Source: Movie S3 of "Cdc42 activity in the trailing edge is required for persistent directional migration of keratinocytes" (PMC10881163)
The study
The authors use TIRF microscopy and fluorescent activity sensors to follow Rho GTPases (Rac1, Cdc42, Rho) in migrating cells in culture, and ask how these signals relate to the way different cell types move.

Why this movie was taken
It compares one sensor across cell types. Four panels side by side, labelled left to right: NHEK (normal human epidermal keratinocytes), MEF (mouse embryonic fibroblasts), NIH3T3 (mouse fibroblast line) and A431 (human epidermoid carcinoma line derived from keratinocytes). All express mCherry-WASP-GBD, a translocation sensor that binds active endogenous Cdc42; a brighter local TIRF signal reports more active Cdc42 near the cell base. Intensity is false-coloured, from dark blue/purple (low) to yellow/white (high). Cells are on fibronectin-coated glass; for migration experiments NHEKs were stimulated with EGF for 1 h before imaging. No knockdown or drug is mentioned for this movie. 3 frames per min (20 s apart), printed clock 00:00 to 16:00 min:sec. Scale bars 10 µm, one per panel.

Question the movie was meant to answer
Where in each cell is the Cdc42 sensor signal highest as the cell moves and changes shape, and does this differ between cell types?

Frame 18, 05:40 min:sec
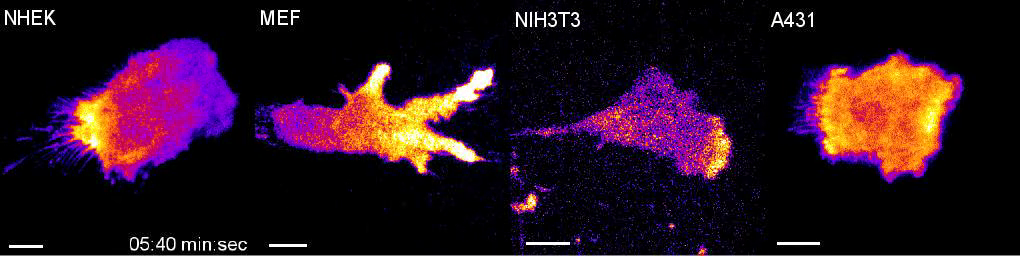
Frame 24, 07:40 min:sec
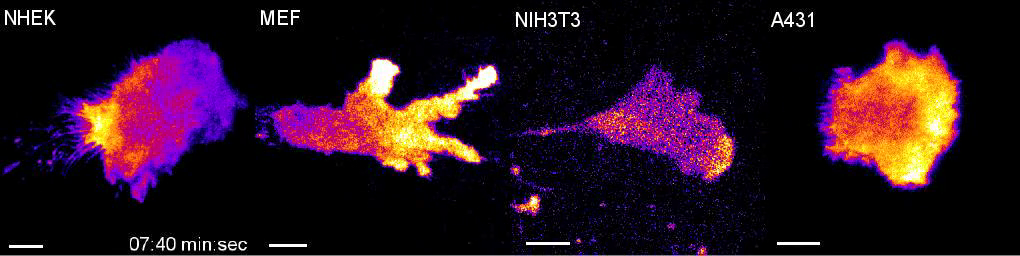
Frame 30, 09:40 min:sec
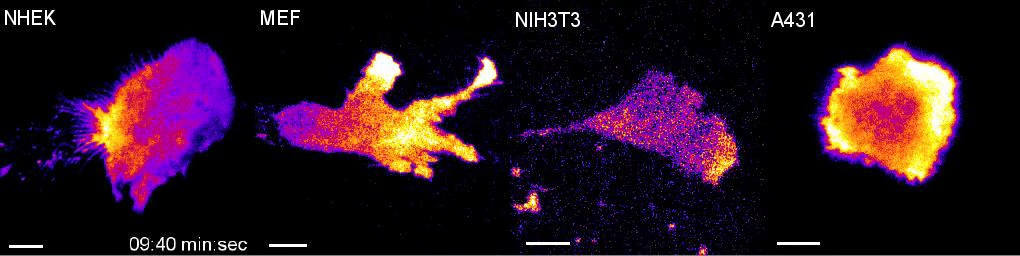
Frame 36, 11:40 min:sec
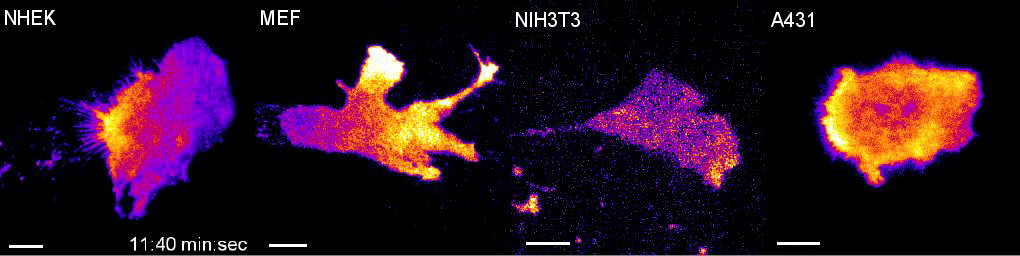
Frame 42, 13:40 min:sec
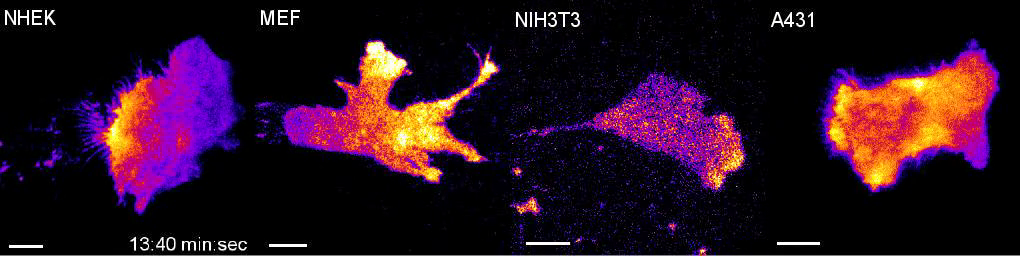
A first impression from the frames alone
A Cdc42 hot spot stays fixed on the substrate while the A431 cell moves over it, at the site of the earlier front band. Seen: from about 12:20 to 16:00 the interior patch brightens and dims repeatedly, but its centre stays within roughly 1 µm in the fixed close-up window while the margin, corners and flank lobe all move. Its position nearly coincides with the middle of the front band at 05:20-06:40 and 07:40, before the margin advanced past it. The patch is less well placed at 10:40-11:40, so continuity is not proven. Inference: the cell may keep a local memory of its paused front, such as an adhesion cluster, a clathrin or caveolar membrane domain, or matrix-bound GEF recruitment, which re-ignites Cdc42. A fixed spot of tight basal contact or a matrix feature is the main alternative. The notes describe bursts behind the front but not this fixed position.

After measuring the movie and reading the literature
A cancer cell's Cdc42 patch that stays put
In the one A431 cell filmed, a bright patch of the Cdc42 sensor stays within about a micrometre of one place for the last four minutes, but the cell itself is nearly still then, so the film does not show that the patch is a memory fixed to the surface.

The tests that memory needs come first, because none can be passed here. There is one A431 cell, no adhesion marker, no membrane or volume reference, no dead sensor, and no second cell crossing the same point.

What is seen is a bright swelling inside the cell, at the base of a lamella that has just spread to the right. In 11 of the last 12 frames it recurs within 1.2 µm of one point; peaks scattered at random in the interior never exceed 5 of 12 in 300 trials. It is 6-7 µm wide and about 12 µm behind the front. Its site is dark before the cell arrives, so it is not fluorescent debris.

The cell is not moving over it while it is fixed. Front and rear each shift under 2 µm in those frames. Scatter is smallest in laboratory coordinates, 0.44 µm, against 0.58 aligned to the front and 0.72 aligned to the rear. That favours the glass, but narrowly.

The link to the earlier front band is one match in four. In frames 17-21 the band's peak lies 1.2 µm from the later patch, a closeness that 2.9% of lamella sites would show. In frames 22-24, 25-30 and 31-37 the peak is 6.7, 3.8 and 13.5 µm away, and in 31-37 the site is not a local maximum. The windows were picked after viewing and the band is long; simple overlap has a 13-44% chance.

The patch also does not ignite alone. Its changes follow the surrounding ring, r 0.81.

Steady interior patches appear in 4 of 6 other cells measured with this sensor: NHEKs of S1, S4 and S6 and the MEF of S3, not the NHEKs of S5 and S3; these counts had no random null. In S6 the patch peak ranged over about 0.7 µm for 12 min while the rear moved about 2.8 µm. Against calling this ordinary, the A431 cell itself showed no clearly fixed site earlier: 6 and 5 of 12.

My reading is a lamella-base zone that pulses with its surroundings over a stationary part of the cell, about 55%; its cause is untested. Contact or thickness alone is about 20%, an invisible matrix feature and true memory about 10% each.

The paper reports A431 signal in protrusions and retractions. Its Fig 1E kymograph shows lamella pulses without comment, and Fig 2A a steady interior stripe in an NHEK. Immobile focal complexes and matrix footprints are known. What is left as new is one fixed patch in one cell.

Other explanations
1. OPTICAL OR GEOMETRIC (closer base, thicker layer in the TIRF field), alone: about 20%. For: no fluorescent control is shown for this A431 cell, while NHEKs in Fig 1A are divided by EGFP; display range 2000-4000, so a displayed 1.5x would be about 1.2x in counts if the movie uses that range. Against: body and patch do not change together (r -0.10); in one NHEK (S6) the fixed Cdc42 patch is 1.5-1.7x cell mean where MRCKbeta is 0.70-0.82x, though MRCKbeta is not a volume control and this is another cell type.
2. SUBSTRATE-ANCHORED MEMORY of the earlier front: about 10%. For: the 1.2 µm match in one window (2.9% by chance) and smallest scatter in laboratory coordinates. Against: three of four earlier windows do not match at that precision; the windows were chosen after viewing; site not a local maximum in frames 31-37; one cell; no adhesion or matrix marker.
3. INVISIBLE MATRIX FEATURE fixed on the glass, without memory: about 10%. Bare fluorescent debris is excluded because the site is dark before the cell arrives (y-kymograph). No other cell crosses the point.
4. Drift, splicing, saturation, bleaching: under 5%. No duplicate frames; saturation under 2% of cell pixels in frames 31-49; patch near saturation only in frame 39.

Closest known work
PMC10881163 (source, opened): same cell and sensor, nearest paper. Reports enrichment in protrusion and retraction; lamella pulses visible in its kymograph. Left as new: only that one interior patch stays fixed for four minutes.
PMC4766498 (opened): fibroblast Cdc42 active in a broad zone at the edge through protrusion, stalling and retraction; focal complexes immobile on the substrate then mature on stalling. Not reported in the passages read: a fixed Cdc42 patch at a former front.
PMC10724141 (opened): same lab, A431 cells and WASP-GBD sensor among its tools, excitable Rho networks, corrects for volume with a control sensor. No fixed Cdc42 site in the passages read.
PMC8257581 (opened): MDCK cells leave matrix footprints that steer later polarity; substrate memory over hours and whole paths.
PMC8479871 (not opened, abstract): membrane curvature pins excitable PIP3 waves in Dictyostelium.
PMC11378911 (not opened, abstract): excitable Rho during retraction.

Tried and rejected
Chance recurrence of noisy peaks: rejected for frames 38-49 (11 vs maximum 5), not clearly for frames 17-28 and 25-36 (6 and 5 vs maximum 5). Continuous patch from frame 17 to 49: rejected. Independent re-ignition: not supported (ring r 0.81). Whole-cell flicker as sole cause: rejected (r 0.30, core varies 10% vs 5%). Bright debris: rejected. Myosin as a simple correlate: in the S4 NHEK the myosin channel at the patch rises from 0.76 to 2.59x cell mean while Cdc42 stays 1.27-1.52x. S1 patch: peak wandered in two of ten blocks. Cannot be run: dead GBD, membrane or volume reference, adhesion marker, more A431 cells.

